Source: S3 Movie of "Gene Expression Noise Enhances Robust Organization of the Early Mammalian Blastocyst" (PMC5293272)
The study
The authors combine stochastic computer modelling with quantitative imaging of preimplantation mouse embryos to ask how the inner cell mass and the surrounding trophectoderm become organised. They measure the transcription factors Cdx2 (trophectoderm) and Oct4 (inner cell mass) in fixed embryos and follow Cdx2 in live ones.

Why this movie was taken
It is part of the live imaging used to follow Cdx2-expressing cells in unmanipulated embryos. It shows an early blastocyst from transgenic mice in which a Cdx2-eGFP fusion is knocked into the Cdx2 locus; green reports Cdx2-eGFP, and its half-life is expected to mimic that of Cdx2. Embryos were isolated at E2.5 and cultured in KSOMaa at 37°C, 5% CO2. Confocal, 63x objective, z-stacks of 2 µm slices every 15 min; sessions ran 12–18 h. Single panel, no clock or scale bar visible in the two frames supplied. Unsure: whether each frame is a projection or a 3D reconstruction, whether the view is rotated, and the time between movie frames (about 41 of 100 are distinct).

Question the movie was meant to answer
Do Cdx2-eGFP cells keep their position in the embryo over time, and does their eGFP signal change?

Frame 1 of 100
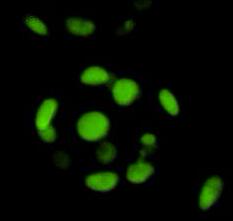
The embryo is sorting its cells into two lineages: an outer epithelium, the trophectoderm, which will build placenta, and an enclosed inner cell mass, which gives rise to the fetus and yolk sac. From other work, outer cells carry an apical domain that restrains Hippo signalling, so YAP enters the nucleus and, with TEAD4, switches on Cdx2. Enclosed cells keep Hippo active, lose Cdx2 and retain Oct4; Cdx2 and Oct4 also repress each other.

Cdx2-eGFP, being a transcription-factor fusion, fills nuclei, so cell borders, the cavity and any Cdx2-negative cells are invisible here. About a dozen nuclei already express it, at unequal levels. Elongated nuclei at the flanks are probably trophectoderm cells flattened around the embryo and seen edge-on, while large round ones nearer the middle may be the same cell type seen face-on, so a central place does not prove an inside position. The dimmer nuclei among them could be cells losing Cdx2, or simply lie deeper. The outlying nuclei may belong to a large cavity wall or to neighbouring embryos.

Following these nuclei will test whether position and Cdx2 level are already fixed, or whether cells still move and adjust expression.

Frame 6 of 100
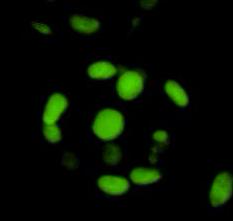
The Cdx2-expressing cells largely keep their neighbours while the embryo shifts, probably rolls slightly and becomes longer. Most nuclei drift the same way, but those at the top and bottom margins also move about 8% further apart, while the distance between the flanks is unchanged; early stretching around a cavity or a small roll could do this. The large central nucleus moves roughly twice as far as several others, as a face-on trophectoderm cell on the near surface would if the embryo turned, though it could also be moving within the epithelium. The rounded nucleus at the lower margin becomes narrow and elongated. Its cell may be flattening as the trophectoderm stretches, or just turning edge-on.

Cdx2-eGFP stays strong in the main nuclei, and no nucleus divides. The dim nucleus beneath the central one loses roughly 15% of its signal, while the one at the lower left barely changes. The small partner on the left flank does brighten as it separates from its overlapping neighbour, while an outlying nucleus shrinks and fades. Small shifts in depth could produce all these changes, so none shows altered Cdx2 expression.

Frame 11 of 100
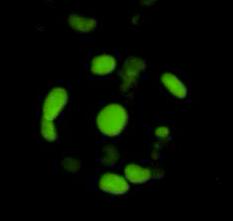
One Cdx2-expressing cell has probably entered mitosis. The round nucleus above the central one stays bright and sharply bounded, then gives way in a single step to a dim, ragged cloud, while its neighbours remain bright. When a nuclear envelope breaks down, a transcription factor can spread into the cytoplasm, diluting Cdx2-eGFP without destroying it. Part of the cloud was already visible behind this nucleus, so it may include a dimmer cell now uncovered. A nucleus leaving the imaged depth could look similar; two bright daughter nuclei nearby would support division.

The other Cdx2-positive cells keep their arrangement. The narrow lower-margin nucleus becomes shorter and wider again while its neighbour hardly changes shape, so the elongation noted earlier more likely reflected turning than lasting trophectoderm flattening. A faint patch emerges beside it, perhaps a nucleus it had hidden. Two outlying nuclei disappear: one fades gradually, probably leaving the imaged volume, while the other vanishes in one step and leaves faint ragged traces, so it too may be dividing.

The dim nucleus beneath the central one loses about a quarter of its signal while bright nuclei hold theirs; it may be losing Cdx2 or lying deeper.

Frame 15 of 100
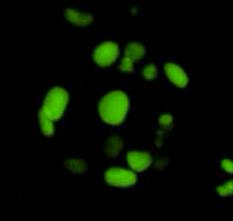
The Cdx2-expressing cell suspected of mitosis has very probably divided. Its diffuse signal persists, then two small, compact nuclei appear in one step, beside and below where the cloud lay, both brighter than it. This fits daughters rebuilding their nuclear envelopes and re-importing Cdx2-eGFP, so the earlier dimming was mostly dilution through the cytoplasm, not loss of fate. Both inherit similar signal; whether both stay outside is not yet clear, since depth is not resolved. The dim round nucleus left beside them is a separate cell, which had contributed the upper part of the cloud.

At the far edge, two bright bodies, one ragged, also appear suddenly where only a faint patch had been. They may be a second newly divided pair, possibly the outlying nucleus that vanished abruptly, or simply nuclei entering the imaged volume.

The other bright Cdx2-positive cells keep their order and brightness as the embryo drifts. The dim nuclei are less steady: the lower-left one brightens by about 40%, and the dim round one also looks brighter as the cloud clears. They may be gaining Cdx2 or moving to a shallower depth.

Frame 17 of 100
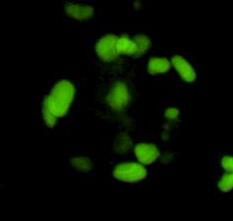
The large central cell has probably entered mitosis. Its nucleus is still sharply bounded one step earlier, then becomes a smaller, blurred core in a faint haze reaching toward its neighbours. This is what envelope breakdown would produce: Cdx2-eGFP escapes into the cytoplasm and briefly shows the cell's extent. That broad extent suits a flat trophectoderm cell seen face-on. The remaining core may mean that dispersal was caught partway, or that the cell is rounding up. A nucleus merely leaving the imaged depth would not explain the haze.

The two daughters of the earlier division grow, brighten and move apart, one between the two round nuclei, the other beside the elongated flank nucleus. Nuclear regrowth with continued Cdx2-eGFP import explains this, though overlap adds brightness to the first, and new synthesis is possible. Both daughters therefore keep Cdx2. The far-edge bodies also become fuller and smoother, strengthening the case for a second newly divided pair.

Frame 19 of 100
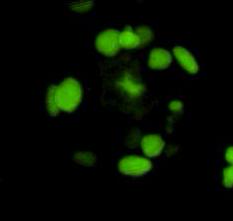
The central Cdx2-expressing cell is still in mitosis. No smooth nucleus reforms; instead the remaining core narrows into an angular, ragged band within persistent haze, and over the last step the band turns by about 30 degrees. Condensed chromosomes gathering into a plate could give this shape if some Cdx2-eGFP stays bound to them, as many transcription factors do in live embryonic stem cells [PMC5156526], and the turn may then be the spindle rotating. Chromosomes are unlabelled, though, and undispersed protein in a rounded cell is also possible. Two daughters are not yet distinguishable.

The earlier cell's daughters continue recovering. The one beside the flank nucleus fills out from a compact block to a rounded nucleus with little dimming, so it is keeping its Cdx2 as it grows.

The embryo probably rolls: the central cell travels farthest, the left-flank nucleus moves inward and looks rounder, and opposite flank nuclei shift little sideways. The dim nucleus beneath moves about 70% as far as the central one, making a far-side position less likely. It also loses about a quarter of its signal, through lower Cdx2 or partial exit from the imaged depth.

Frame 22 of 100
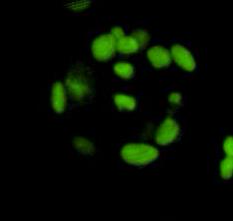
The central Cdx2-expressing cell completes chromosome segregation: its oblique band turns a little further, splits into two blurred masses, then yields two compact bright nuclei as the haze clears. The masses part roughly across the band's long axis, supporting the idea that it was a metaphase plate retaining some Cdx2-eGFP. The cleared haze fits rebuilt envelopes re-importing the reporter. Both daughters carry similar Cdx2, and they lie side by side in this view. If the mother was a face-on trophectoderm cell, the spindle probably lay within the epithelium, keeping both daughters outside, but depth is not resolved.

The large left-flank cell now enters mitosis too: its smooth nucleus abruptly becomes a diffuse cloud that has not yet divided. Its elongated partner stays intact and looks brighter once uncovered, so this need not mean new Cdx2 synthesis.

At the top margin, a small Cdx2-positive nucleus comes into view between the large round nucleus and the first pair's upper daughter. It was a slight bulge behind that daughter before, so rolling has probably uncovered it. The other bright cells keep their order. The dim nucleus below the centre fades almost from view, through Cdx2 loss or leaving the imaged depth.

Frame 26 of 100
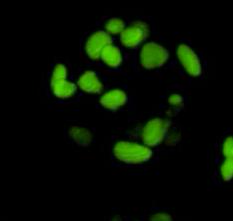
The left-flank cell finishes dividing, so at least three Cdx2-expressing cells in this embryo have now divided within a short period. Its haze first loses the brighter core and spreads evenly, then two compact nuclei appear in one step and enlarge, both Cdx2-positive. No clear band precedes them, perhaps because the metaphase plate faced the viewer or less reporter stayed on chromosomes. One daughter overlaps the elongated flank nucleus while the other lies nearer the embryo's middle. That could be an inward-directed division, but the second daughter may sit on the near surface; retained Cdx2 cannot decide, because inherited protein would take time to decay.

The central daughters grow and separate while staying bright, one coming to overlap the large round nucleus. Of the first pair, the daughter beside the opposite flank nucleus widens and dims modestly, probably diluting Cdx2-eGFP as it expands, though greater depth or reduced expression is possible. Its sister stays brighter, partly through overlap. The dim nuclei still show no clear gain of Cdx2.

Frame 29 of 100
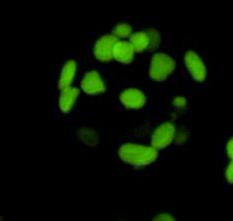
The Cdx2-expressing cells are mainly settling after division. No further nucleus breaks down or splits, and all six daughters keep strong Cdx2-eGFP. The left-flank daughter slides clear of the elongated nucleus, narrows and turns until the two lie end to end along the embryo's margin. That suits a trophectoderm cell re-spreading within the epithelium, although rolling also changes its outline. Its inner sister fills out and stays bright, but lags behind the general drift. It could lie deeper or be moving toward the flank, so an inside position remains unproven.

The lower central daughter moves farthest, opening a gap from that inner sister; this could reflect near-surface rolling, cell spreading or both. In the first-divided pair, the upper daughter stays bright as the dim nucleus behind it is uncovered, so its brightness is largely its own. Its sister shows no steady loss. The dim nucleus near the lower left loses about 40% of its signal, mostly as the whole embryo shifts abruptly, while bright nuclei do not dim in step. A change of depth is therefore likelier than falling Cdx2, though neither is proven.

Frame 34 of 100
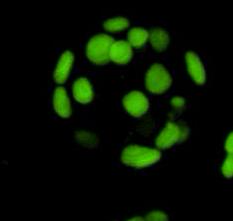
The Cdx2-expressing cells are spreading apart and settling after their divisions; none enters mitosis, and all six daughters keep strong Cdx2-eGFP. The top-margin nucleus shifts outward and lengthens along the rim, while a gap opens between the two left-flank nuclei. The rim nuclei together come to enclose about 15% more area, and the embryo grows by roughly 4-6% in both directions. This fits trophectoderm stretching, perhaps around an enlarging cavity, better than rolling alone, although turning edge-on would also elongate a nucleus.

Uniform expansion cannot explain everything. The lower daughter of the first-divided pair moves well toward the lower central daughter and away from its sister, faster than nearby flank nuclei. It may be sliding within the epithelium or carried by rolling. The left-flank cell's inner daughter loses its pointed corner, becomes oval and moves toward the margin with its neighbours, weakening the suggestion that it was directed inward, although its depth remains unknown.

The dim nucleus near the top is uncovered and brightens by about 30%, and the lower-left one recovers by a similar amount, while bright nuclei stay level. Both may be gaining Cdx2 or simply lie shallower.

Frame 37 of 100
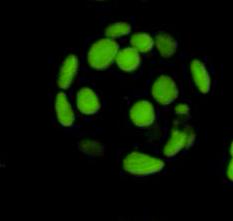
The Cdx2-expressing cells are in a quiet phase: none divides, none loses its signal, and the daughters hold their places. Much of the movement is shared with the neighbouring nuclei leaving the field, so it is drift rather than migration. On top of it, the face-on nuclei travel somewhat farther than most rim nuclei, as the near surface would if the embryo rolled slightly.

The left-flank cell's inner daughter now moves with this face-on group, downward past its flank neighbours, and its nucleus fills out modestly. It therefore probably sits in the near trophectoderm, further weakening the inward-division idea. The first pair's lower daughter also keeps pace with that group and no longer gains on the lower central daughter, so its earlier movement need not mean lasting sliding within the epithelium.

The upper central daughter parts from the large round nucleus, which becomes oval, by rolling or cell spreading. The dim top nucleus brightens no further, giving no support for rising Cdx2.

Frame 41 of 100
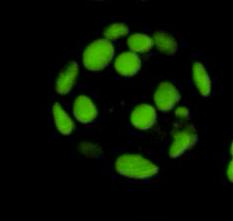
The Cdx2-expressing cells stay in interphase and redistribute gradually, with neither division nor loss of signal in the bright nuclei. The two left-flank nuclei draw slightly further apart, the lower-margin nucleus separates from its bright neighbour, and the upper central daughter moves clear of the large round nucleus. Trophectoderm spreading would open such gaps, but over this interval the rim nuclei enclose only about 2% more area and several converge toward the lower left, so rolling or sliding within the epithelium must contribute.

The left-flank cell's inner daughter now travels with its flank neighbours and much farther than the lower central daughter. Its earlier movement with the face-on nuclei is therefore weaker evidence of near-surface position than I suggested, though nothing shows it going inward and it keeps its Cdx2.

The dim top nucleus narrows along the rim and its peak signal rises by about a tenth. Turning edge-on would concentrate the same signal, so this is not convincing evidence of more Cdx2. The dim lower-left nucleus fades by about a tenth, with falling Cdx2 and greater depth still indistinguishable.

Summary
The embryo is building a Cdx2-expressing trophectoderm around an inner cell mass; in other work, outer-cell polarity restrains Hippo signalling, allowing YAP and TEAD4 to activate Cdx2 [PMC5370188]. Here Cdx2-eGFP marks nuclei at unequal levels. If each of the 41 distinct frames is one 15 min stack, the sequence lasts about 10 h, but this interval is inferred; the rest of the file is blank.

At least three Cdx2-expressing cells divide. The upper cell disperses its reporter by frame 11 and has two daughters by frame 15. The central cell enters mitosis around frame 17 and has separated by frame 22. The left-flank cell is in mitosis at frame 20 and has divided by frame 25. After each division the signal returns to two compact nuclei, fitting re-import after envelope breakdown, and these grow. An outlying nucleus, probably in a neighbouring embryo, may divide too (frames 8 to 15). From frames 29 to 41 the nuclei spread apart without further clear division, and the rim nuclei come to enclose about a fifth more area. That fits trophectoderm stretching, probably around a growing cavity, with rolling and drift added. Cell borders and the cavity are unlabelled.

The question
Partly answered. The bright Cdx2-eGFP cells mostly keep their broad neighbourhoods and signal. All six daughters remain positive through frame 41, so the transient dimming at frames 11–24 reflects mitosis rather than lost identity. One daughter dims by about a quarter as its nucleus expands, then partly recovers. Local positions do change: daughters separate, and the left-flank cell's daughters shift and reorient (frames 26–41).

None clearly moves inside, but depth is unresolved and the embryo probably rolls, so retained outside position is unproven. In other embryos, outer cells do move inside after dividing, and division angle predicts fate poorly [PMC4034423].

The dim nuclei do change. The one below the centre declines from the start and is almost gone by frame 22. The lower-left one roughly doubles by frames 22–27, drops by about 40% by frame 29 and partly recovers. The dim top one brightens by nearly half from frames 29 to 41 but stays below its bright neighbours. Bright nuclei show no matching swings, so bleaching is unlikely; Cdx2 level or changing depth could explain each case. No dim nucleus becomes as bright as the main nuclei.

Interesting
1. The three divisions cluster between about frames 11 and 25, followed by a quiet period. The cells may retain partial synchrony from earlier cleavage. The clustering is clear, but its cause is uncertain with so few cells. Lineage tracking with a histone reporter across many embryos would test it.

2. The central cell keeps a band of Cdx2-eGFP in mitosis that turns by nearly 50 degrees (frames 18–20) and then splits across its long axis. Some Cdx2 may stay on chromosomes and help daughters resume trophectoderm transcription, and the turn may be the spindle rotating before anaphase. I am fairly confident about the band and its turn in this view, much less about their function; many other factors stay on mitotic chromosomes in live stem cells [PMC5156526]. Imaging with a DNA marker, photobleaching and mitosis-specific Cdx2 degradation would test this.

3. A small, bright body near the right flank, with faint fragments beside it, persists from frames 1 to 41 without growing or fading. It could be a condensed nucleus from a dying cell, a nuclear fragment, or a nucleus only partly within the imaged depth. Confidence in any one is low. Full z-stacks, a membrane marker and cleaved caspase-3 or TUNEL staining would distinguish them.

